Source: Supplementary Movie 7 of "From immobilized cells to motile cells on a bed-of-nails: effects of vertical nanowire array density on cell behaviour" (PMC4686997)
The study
The authors grow L929 mouse fibroblasts on gallium phosphide (GaP) substrates carrying upright nanowires about 4 µm long and 80 nm wide, at 0.1, 1 or 4 nanowires per µm², with flat GaP and polystyrene as controls. They ask how nanowire density affects cell movement, division and shape.

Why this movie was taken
It is a label-free time-lapse used to look at cell morphology on nanowires. It is a single grey-scale panel from a phase holographic microscope (633 nm laser); there are no fluorescent markers, and brightness comes from the reconstructed phase image, with cells brighter than the background. The nanowire density is not printed; the text suggests a low (0.1 per µm²) or possibly medium (1 per µm²) array, but this is unsure. The printed clock (h:min:s) runs from 00:00:00 to 71:55:00; images were normally saved every 5 min, and some frames in the file are repeats. The length of the white scale bar is not stated; L929 cells are about 25 µm across.

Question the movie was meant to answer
What shapes do the cells take on the nanowire substrate, and how do these change over time?

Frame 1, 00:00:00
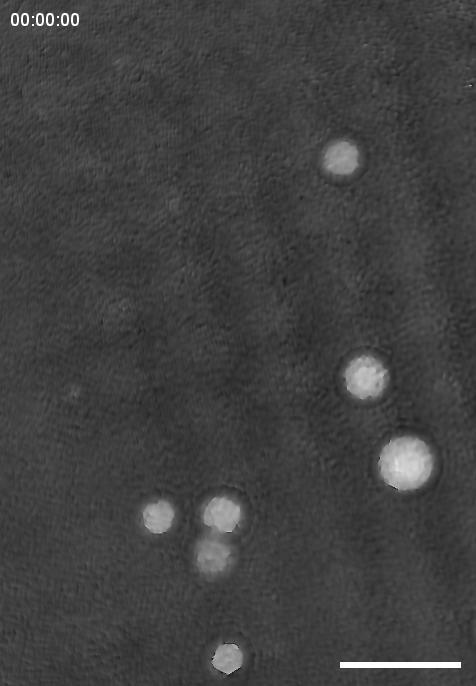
These are L929 mouse fibroblasts, cells that must anchor to a surface to crawl and divide, resting on a GaP bed of upright nanowires. On flat substrates, a settling fibroblast binds adsorbed matrix proteins through integrins. Actin polymerisation then pushes lamellipodia outward while myosin pulls on the new adhesions, so the sphere flattens and polarises. Here the wires, too thin to be resolved, may restrict where adhesions form, indent the membrane, or hold the cell partly off the base. The experiment asks which shapes result, and whether the cells can still move, round up and divide.

At time zero the seven cells are still round and mostly separate, with no lamellipodia or tails, which fits cells recently detached and seeded, their cortical tension not yet balanced by adhesion. The signal follows optical thickness, so their bright, compact profiles indicate tall bodies with little spread area. One cell is clearly larger and brighter than the rest; it may be late in the cell cycle or polyploid, but a single frame cannot tell. In the touching pair, the dimmer, soft-edged partner may be starting to flatten, or may simply lie at a different height. Whether any cell has attached firmly is not yet known.

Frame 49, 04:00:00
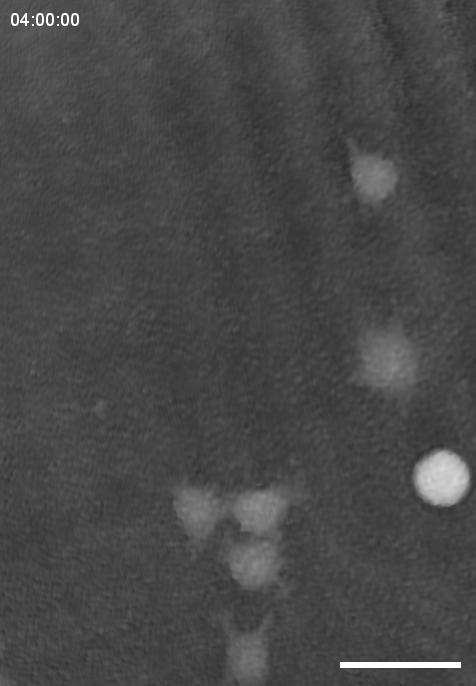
Six of the seven fibroblasts have now attached and are spreading, so this surface supports adhesion, but they do so at different rates. The cell nearest the large one broadens and dims within the first 40 minutes, meaning its volume is being redistributed into a lower, wider body. The others stay round longer, and processes become obvious only after about two hours. By four hours the lowest cell has two horn-like extensions, the uppermost a single thin one, and the clustered cells have angular corners. Actin-driven protrusions are probably finding a few firm anchor points, with myosin tension drawing in the edge between them; whether wires are those anchors cannot be seen.

The large cell remains tall and smooth-edged. Four hours is long for normal mitotic rounding, so delayed attachment or mitotic arrest is likelier. Most shared displacement is field drift, not migration. The dimmer partner of the pair was still round at 01:20, weakening my suggestion of early flattening.

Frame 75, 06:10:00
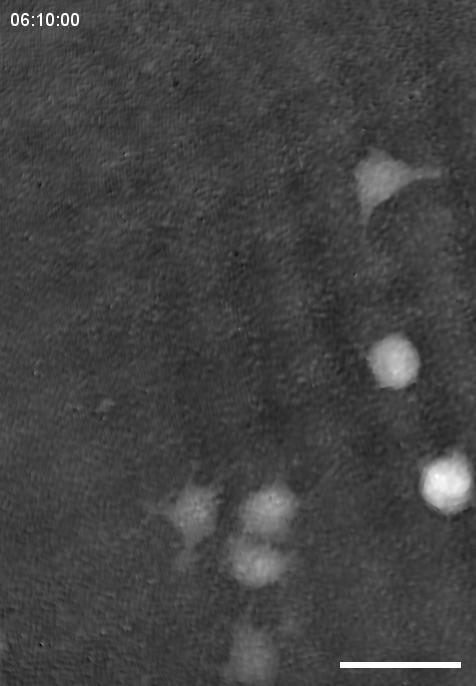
The fibroblasts are remodelling their shapes rather than steadily flattening. The cell that spread first reverses: it is still broad at 05:20, begins to thicken by 05:50 and is a compact sphere by 06:10. Such quick rounding fits mitotic entry, when adhesions disassemble and cortical myosin and osmotic pressure raise the cell, but simple loss of adhesion could look the same; only a division would settle it.

The large cell breaks its long quiescence. From 04:50 to 05:30 its body distorts and stretches along one axis and pushes out a knob, then it recompacts by 05:40. After more than four hours of rounding, an attempted cleavage with blebbing at the poles would explain this, and no second daughter is visible. Prolonged and aborted divisions have been described for L929 cells on GaP nanowires of similar or greater length (PMC4282547). Blebbing without mitosis, or early death, remain possible.

The uppermost cell swaps its first process for a downward one, partly rounds up, then by 06:10 has a long sideways arm and a downward tail, so its anchorages seem short-lived. The lowest cell has lost its horns, and the leftmost clustered cell has pulled away from its neighbour while staying spiky.

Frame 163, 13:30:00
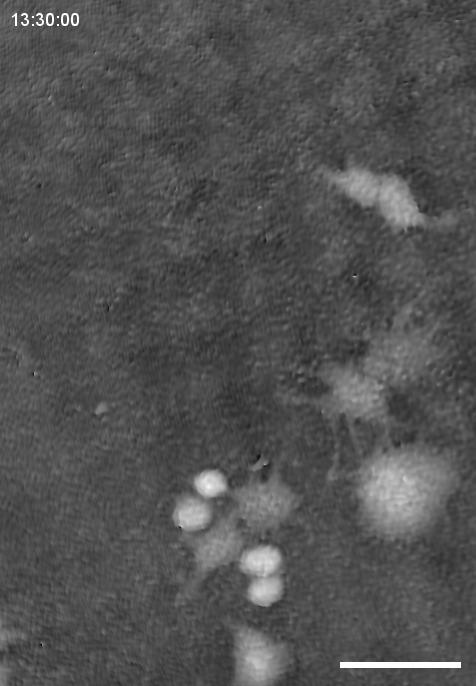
The fibroblasts are now cycling on this surface: five of the original seven divide, leaving twelve cells. The cell that rounded by 06:10 is a cleaving pair at 06:30, so that rounding was mitotic. The upper-right cluster cell is spherical at 11:00 and split by 11:10, and the uppermost cell is a touching pair at 12:00; the other two cluster cells become compact pairs at 13:20 and 13:30. Rounding gives the spindle room, and the actomyosin ring then pinches the cell in two.

Daughters re-adhere quickly. The first pair is already spread by 07:10 and later branched, one daughter extending fine threads toward the large cell; these may be protrusions or retraction fibres. The uppermost pair goes from round to elongated by 13:30, tails pointing away from each other.

The large cell distorts once more at 06:20, narrowing with a knob at each end, rounds up, and then spreads from about 07:00 to 07:30 as one broad, spiky, later scalloped cell. Its summed optical thickness stays about twice that of a neighbour and is not halved, so no daughter was lost from view. Aborted cytokinesis followed by re-spreading fits best, and would leave it polyploid or binucleate, though its nuclei cannot be seen. It is still viable.

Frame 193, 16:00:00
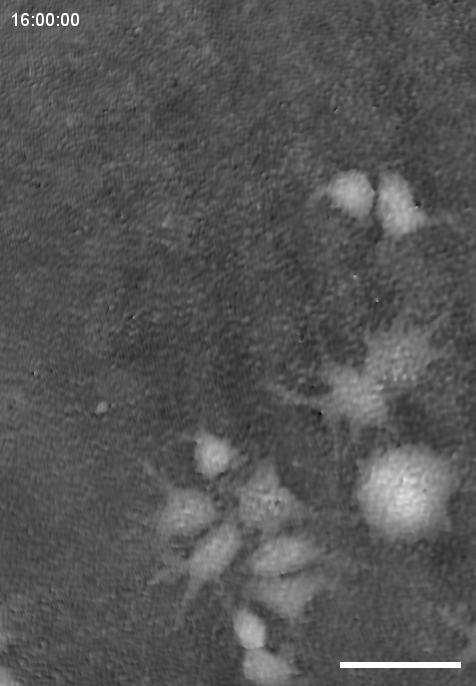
The last of the normal-sized founders now divides, so six of the original seven have done so, making thirteen cells; only the large one has not. The lowest cell draws in its edges from 14:00, is a sphere at 14:40 and two daughters by 15:10. By 16:00 its daughters are already unequal in shape, one compact and tapered, the other broader.

The newborn cluster cells lose their mitotic stiffness quickly, going from tall spheres at 13:30 to lower, angular bodies within 30 minutes, probably as cortical myosin relaxes and integrin adhesions re-form. The lower pair then settles side by side as tapered cells. Spreading is not one-way: one upper daughter elongates by 14:40, then recompacts apart from its sister.

The uppermost sisters shorten and pull apart, so their stretched shape was also temporary. A thread from the first pair toward the large cell persists, suggesting a firm anchorage. The large cell stays tall with a spiky margin.

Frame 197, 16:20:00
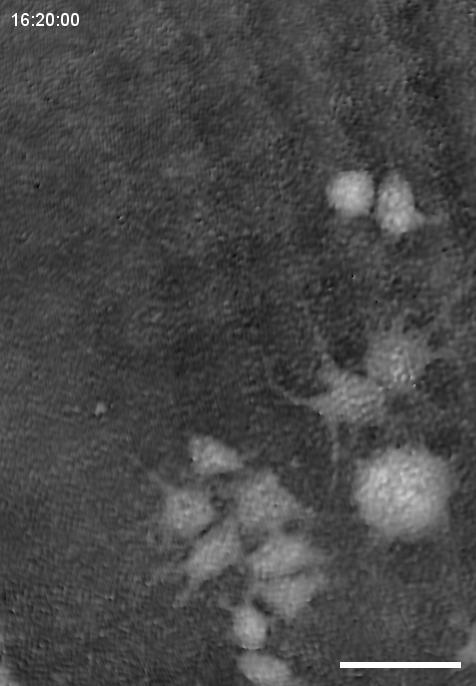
The young fibroblasts keep exchanging compact and spread shapes without dividing, so the count stays at thirteen. The left uppermost sister has lost its side process and become a smooth sphere. Born only about four hours ago, it is unlikely to be entering mitosis again; more probably its adhesions released and cortical myosin drew the body in. Its sister keeps a short tail, so it still has an anchor on that side.

The compact daughter at the top of the cluster does the reverse, going from a rounded body to a wedge tapering toward its neighbours, which fits renewed protrusion and adhesion. In the first pair, the left daughter is now star-shaped, with slender arms reaching outward, upward and down beside the large cell. The inward-curved edges between the arms suggest myosin tension held at a few anchor points, though whether these are wires cannot be seen. The lower sisters have edged apart, and the large cell stays tall and undivided.

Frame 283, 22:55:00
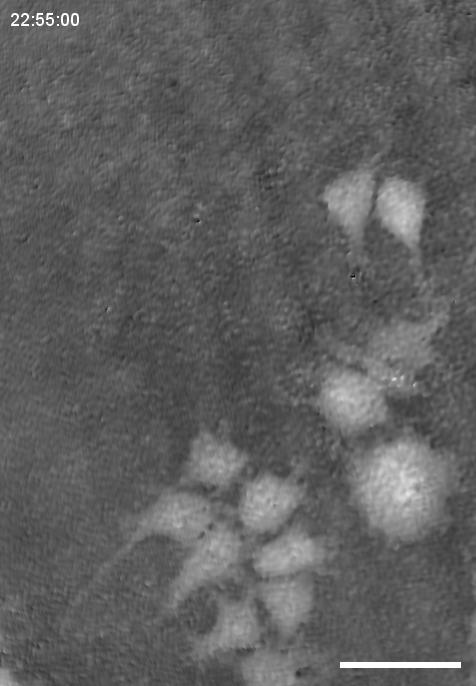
The fibroblasts swap anchorages for hours, and one of the first pair divides, probably bringing the count to fourteen. The round uppermost sister re-extends a long side tail by 17:20, so its rounding was not mitotic. That tail shortens after 20:00, and by 22:55 both sisters point tails downward, suggesting polarity is reset when one adhesion fails and another forms. The leftmost cluster cell instead lengthens one thin tail over several hours, probably a rear or side adhesion that holds while the body pulls against it.

In the first pair, the right daughter draws in its edges and is a sphere at 21:20. By 21:40 two bodies touch in its place, an upper one already re-spreading and a small, thick sphere below it. This fits mitosis about 15 hours after the cell was born, with daughters that re-adhere at different rates. The authors circle the small body at 22:20; by 22:55 it too has flattened, and the pair is a dim, ragged sheet.

The star-shaped daughter slowly draws in its arms and is rounded by 22:55. The arm beside the large cell is lost too, so that anchorage was temporary. At over 16 hours old it could be nearing mitosis, but gradual retraction fits equally.

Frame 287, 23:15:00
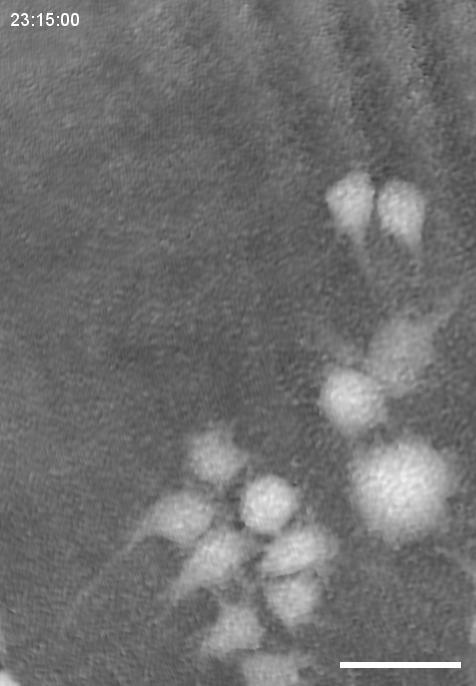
One of the cluster fibroblasts, the one facing the large cell, rounds up quickly, while the other thirteen stay undivided. At 22:55 it still has a pointed corner toward the large cell; by 23:05 it is circular, and at 23:15 it stands out as a smooth, compact sphere among its angular neighbours. Stiffening of the cortical actomyosin as adhesions let go would do this, and the speed and smooth edge fit mitotic entry. It was born only about 12 hours ago, however, and the uppermost sister's rounding proved a false alarm, so only a division will settle it.

The newborn first-pair cells go on re-spreading: the ragged sheet is now a more coherent body with a long arm reaching away from the neighbouring first-pair cell. The second, smaller daughter can no longer be separated from it, probably because it is flat and overlapped. The neighbouring first-pair cell stays round and undivided.

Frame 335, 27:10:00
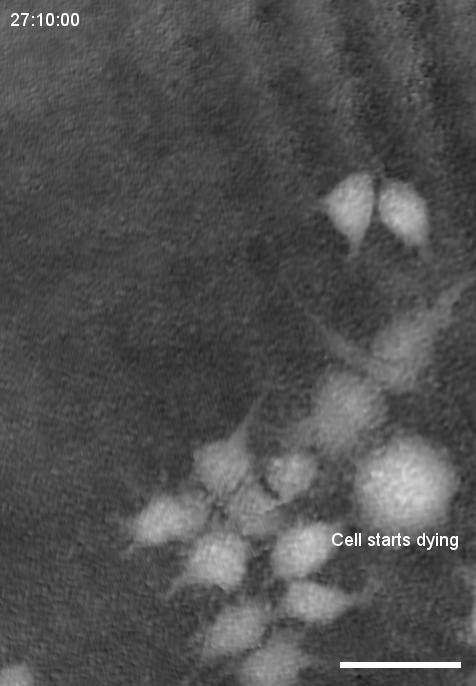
Two second-generation cluster fibroblasts go through mitosis, probably bringing the count to sixteen, so cells born on this surface can also divide. The cell that rounded at 23:15 is a constricted dumbbell by 23:55, as expected when the actomyosin ring closes, giving it a cycle of about 12 h 45 min. Its daughters are low and separating by 24:45, probably as cortical tension falls and adhesions re-form. The leftmost cell loses its long tail by 24:35, is a tall sphere at 25:15 and splits at 25:35 into two unequal, touching bodies.

In the first pair, the rounded daughter flattens by 24:45 into a broad, thin cell without dividing; gradual retraction or an aborted mitosis could explain this. Between it and the re-spread sheet, a small narrow body becomes distinct from about 23:35 and sends out a long, thin thread by 26:35. It is probably the smaller daughter of the 21:40 division, now elongating.

The authors' caption "Cell starts dying" appears beside the large cell, probably its target. That cell has lost much of its spiky margin and become smoother, consistent with adhesion loss, but it has neither collapsed nor fragmented, so shape alone does not yet show death.

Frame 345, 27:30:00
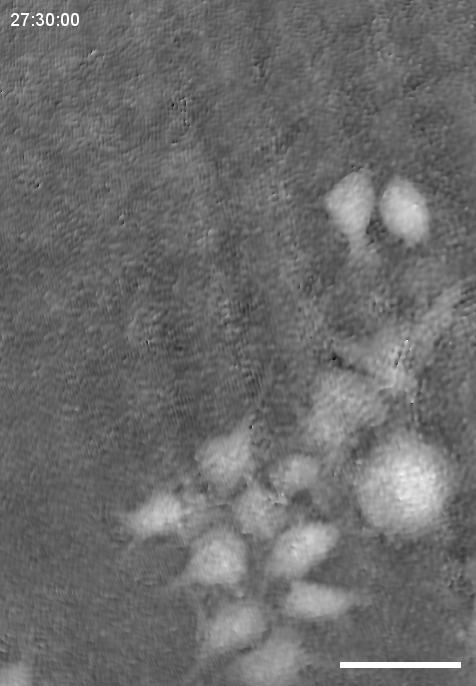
The sixteen fibroblasts make only small adjustments to their anchorage over these 20 minutes, and none divides. The left uppermost sister's downward tail broadens at its tip, probably as new protrusion there widens its hold, while the right sister loses its short tail and becomes a smooth oval, as expected if that adhesion let go and cortical tension drew the edge in. In the cluster, the cell nearest the old caption lengthens into a wedge toward the large cell. The leftmost pair remains unequal, with one tapered, thick body beside a much lower partner; daughters re-spreading at different rates would explain this.

The large cell is still tall, round and whole, without blebs or fragments, so its shape does not yet show the death the authors annotated. All cells fade together at 27:20 and recover, so this is a failed phase reconstruction. The noisier background at 27:30 may also hide the narrow cell's thread beside the first pair, so I would not call it retracted.

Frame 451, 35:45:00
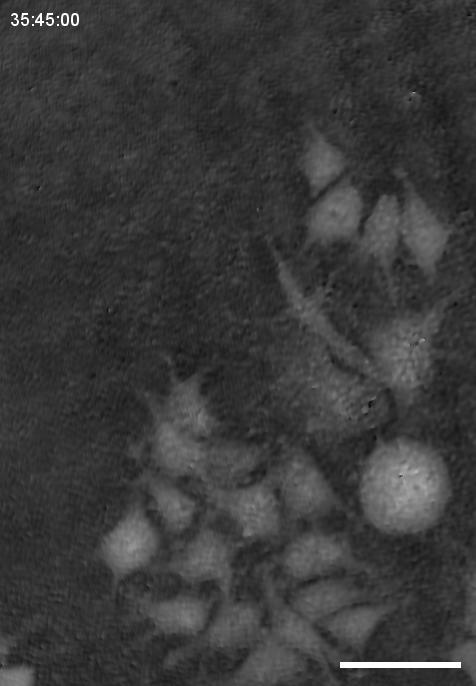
The fibroblasts go through a burst of second-generation divisions, eight in all, bringing the count to about 24, though some cells leave the lower edge of view. In the cluster, two neighbours cleave at 28:40 and 28:50, the top cell is a dumbbell at 30:20, the lowest pair divide at about 31:25 and 33:15, and a lower cell is a round pair at 32:55. The uppermost sisters cleave at 29:20 and 29:40, about 17.5 hours after their birth. The right sister had regrown its tail by 27:40 and rounded only by 29:00, so its smooth oval at 27:30 was a passing retraction. The close timing of these two is not general: other sister pairs divide hours apart. Most daughters flatten within about an hour, and one from the top cell becomes star-shaped.

The narrow cell beside the first pair lengthens and thickens into a spindle. The authors outline it at 31:05 as one cell with short side branches, supporting its identity as a separate cell, probably born at 21:40.

The large cell instead loses its remaining spikes after 29:00 and becomes a smooth, whole sphere. Failed adhesion fits the authors' death call, but renewed mitotic arrest remains possible.

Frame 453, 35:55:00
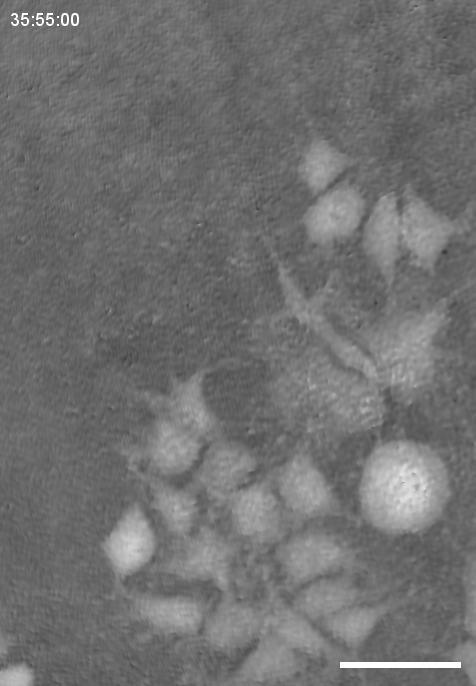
The fibroblasts are re-placing their anchorages within minutes, with no division. The star-shaped cell at the top of the cluster reorganises most: its upward spikes are replaced by one slender arm curving toward the first pair, with a smooth concave edge below it. Actin-driven protrusion probably found a hold on that side while older adhesions let go, and myosin tension pulled the free edge inward. Among the four uppermost cells, the rightmost loses its upward tail and points sideways instead. A dim cluster cell just below the star-shaped one looks more compact, perhaps recoiling after partial detachment. The leftmost cluster cell draws in its sides and thickens, keeping only a point at each end, which could be the start of mitotic rounding.

The narrow cell keeps its side branch and ends bluntly against its triangular first-pair neighbour. Beneath it lies the very flat, broad first-pair cell that rounded without dividing. The large cell stays a smooth, intact sphere, so death and arrest remain unresolved. The overall brightening is a phase-offset shift, not thickening of all cells.

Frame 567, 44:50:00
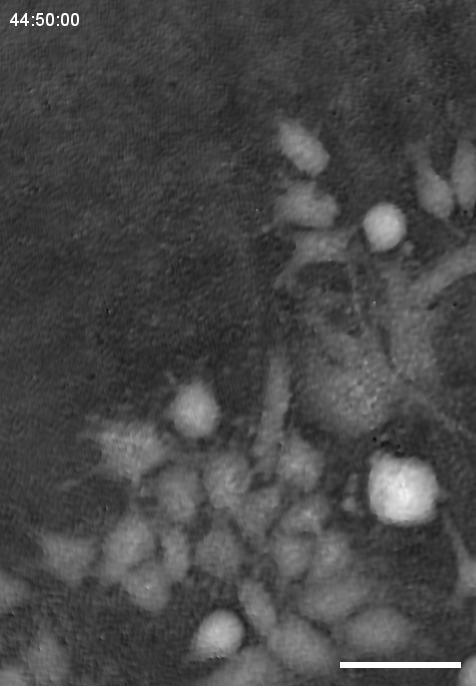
The fibroblasts go through about ten more divisions and crowd the cluster, while the large cell begins to bleb. The leftmost cell is constricted from 36:25 and split by 37:05. The cell facing the large one and its neighbour round up and split by 38:15 and 38:35. The triangular first-pair cell becomes two round bodies at 38:55, spread by 40:35. Further pairs appear below at 41:05, at the left at 41:55, in the uppermost group at 42:05 and 43:50, and in and below the mid-cluster by 42:35. Most daughters flatten within about an hour. One beside the large cell instead stays small and thick beside a lumpy, ragged body until about 41:35 before spreading, a slow exit from cytokinesis. The narrow cell thins and merges with the flat cell beneath it by 40:15, so its form lasted about half a day.

The large cell is smooth until about 40:15, then lumpy by 41:15 and knobbed by 41:35, losing roughly a quarter of its outline area by 42:45 and ending squarish at 44:50. At 43:00 the authors mark its knobs and the small beads beside it as "Blebs". Bulging of a weakened cortex under contractile pressure, with volume loss, supports their death call over simple arrest.

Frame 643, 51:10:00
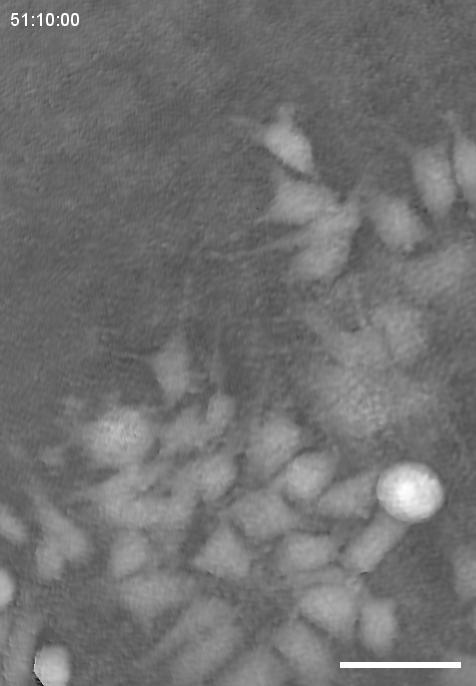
The fibroblasts keep dividing while the large cell passes through a violent blebbing phase. The spheres topping the cluster and beside the uppermost group are each two bodies by 46:00, confirming mitotic rounding. Further doublets appear mid-cluster and below by 47:00, at the cluster's left by 48:00, and at its left and lower edges by 50:00. Daughters flatten within one to two hours, and one grows a thin tail into open substrate by 47:00, so adhesion recovers quickly despite crowding.

The large cell grows lobed from 46:00, is lopsided at 48:00 and throws out blebs all round at 49:00, which are gone again by 49:50. It is then a smooth, thick sphere with an outline about a quarter smaller than before. Contractile pressure probably forced membrane out where the cortex was weak, as in apoptosis, which strengthens the authors' death call. The blebs' disappearance within an hour suggests that a contractile cortex still worked, or that some broke away; persistent optical thickness argues against complete loss of contents. Two neighbours now reach its edge, perhaps simply filling free space, since engulfment is not visible.

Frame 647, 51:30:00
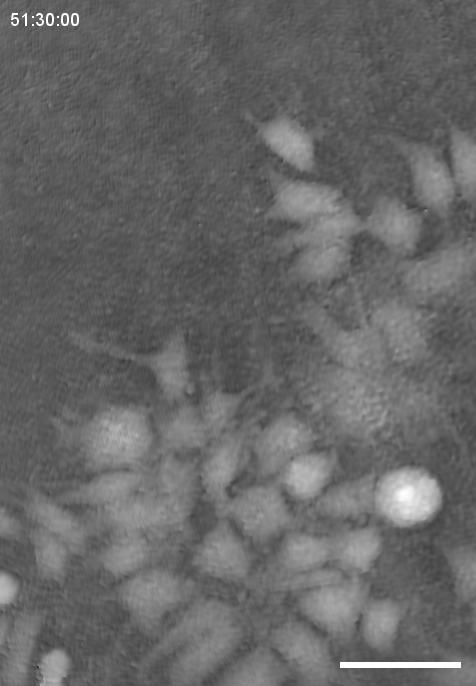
The fibroblasts are trading anchorages within minutes, and the large cell pauses after its blebbing. One of the two neighbours that reached its edge, the rod-shaped one below it, draws back between 51:20 and 51:30 and becomes a compact body against the next cell. Its hold probably failed and myosin tension recoiled the body, so that contact was transient, which argues against engulfment by this neighbour. The other still reaches the edge but is lower. The large cell stays smooth, whole and optically thick, so it has kept much of its contents; death is not yet settled.

At the cluster's top, the spiky cell lengthens its side arm well into open substrate while its upward thread fades. A cell in the uppermost group loses its long side tail, and its group now tapers to a point touching the neighbour. A mid-cluster cell becomes rounder and thicker, possibly entering mitosis, though one corner persists. The lower-left sphere narrows and looks lobed, but its poorly reconstructed edge prevents calling a division.

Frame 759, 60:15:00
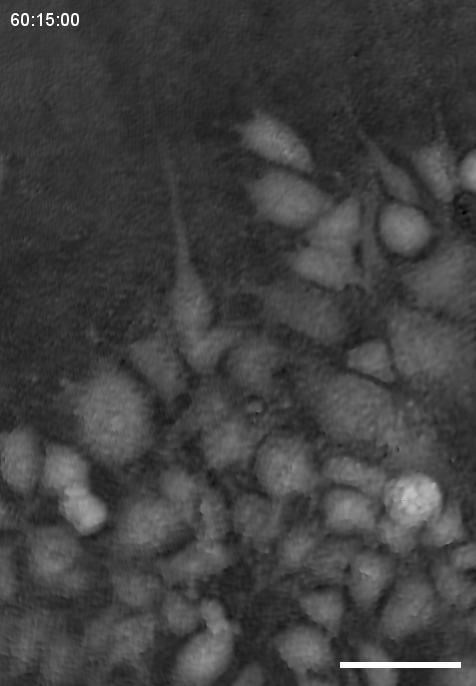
The fibroblasts keep dividing and pack the substrate more tightly, while the large cell's interior breaks up. The thickened mid-cluster cell splits at 52:30 and its neighbour at 52:50, confirming mitosis, and more pairs follow at the lower right by 54:00, mid-cluster by 55:20 and lower left by 57:05. A cell on the edge of the flat first-pair cell cleaves raggedly at 57:45, its two bodies covered in blebs, but its products spread by 58:35; this fits vigorous cortical contraction in cytokinesis, not death. One of two neighbours at the left edge is a sphere by 60:05 and is lengthening at 60:15. Many interior cells are rounder, probably because neighbours limit their spreading.

At the free edge, the cell circled at 55:45 has just climbed clear of a wedge-shaped neighbour, with a tail already leading outward. Its body is narrow, then teardrop-shaped by 57:00, and from 59:15 it tapers into a longer, straight tail, as expected if the far anchor holds.

The large cell turns mottled abruptly, between 51:50 and 52:00, and shrinks again. A sudden change in its contents fits loss of membrane integrity or internal breakdown, strong support for death. Neighbours touch it again from 52:40, but engulfment is not visible.

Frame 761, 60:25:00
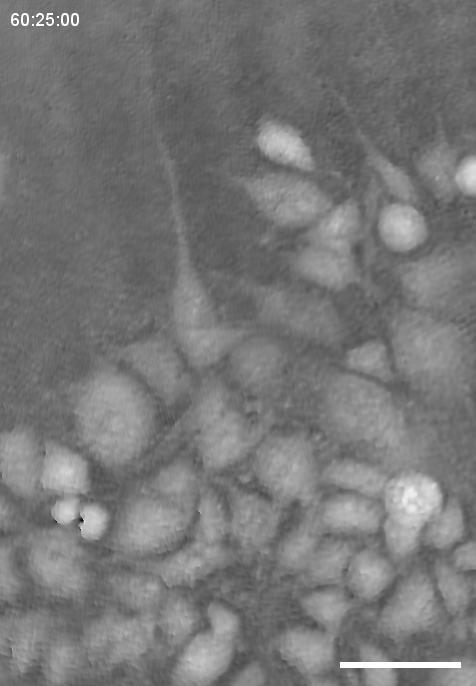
A fibroblast at the cluster's left edge completes cleavage within these ten minutes. The lower of the two touching bodies there, lobed at 60:15, is now two small, optically thick spheres, as expected when the actomyosin ring closes and the cortex is still stiff. The squarish body above them stays whole, so it is a separate neighbour.

The outermost cell of the uppermost group loses its spikes and becomes a smaller, thicker oval, so its adhesions have let go; mitotic entry or simple retraction could explain this. The cell beneath it gathers its ragged edge into one pointed process. The nearby sphere remains round and undivided.

The long-tailed cell keeps its distant anchor, while its base now runs smoothly into a sideways foot, through re-spreading or overlap with a neighbour. The large cell stays mottled but unfragmented, with a neighbour wedged beneath it. The general brightening is a phase-offset shift.

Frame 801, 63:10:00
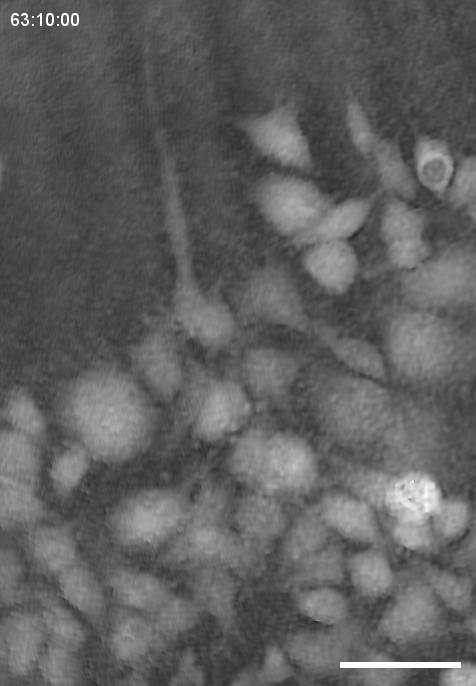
The fibroblasts are still cycling at high density. The left-edge daughters flatten within 40 minutes, and the squarish neighbour above them becomes a tall sphere by 62:10 and a doublet by 62:30, confirming that it was a separate cell. The sphere in the uppermost group splits by 61:05, and its daughters soon re-spread. The outermost cell there, a smooth oval at 60:25, has spikes again by 61:05, so that rounding was retraction, not mitosis.

The authors outline the long process at 61:20 as one narrow cell with two short side branches, leaving out the rounded body at its base. The sideways foot was therefore probably an overlapping neighbour. Its conical base thins as the shaft thickens, suggesting that cytoplasm moves outward along it while the far anchor holds.

Near the uppermost group, a cell shows a dark-centred ring by 62:30. This may be a vacuole, or phase wrapping in a tall, rounding cell. The large cell stays mottled but unfragmented.

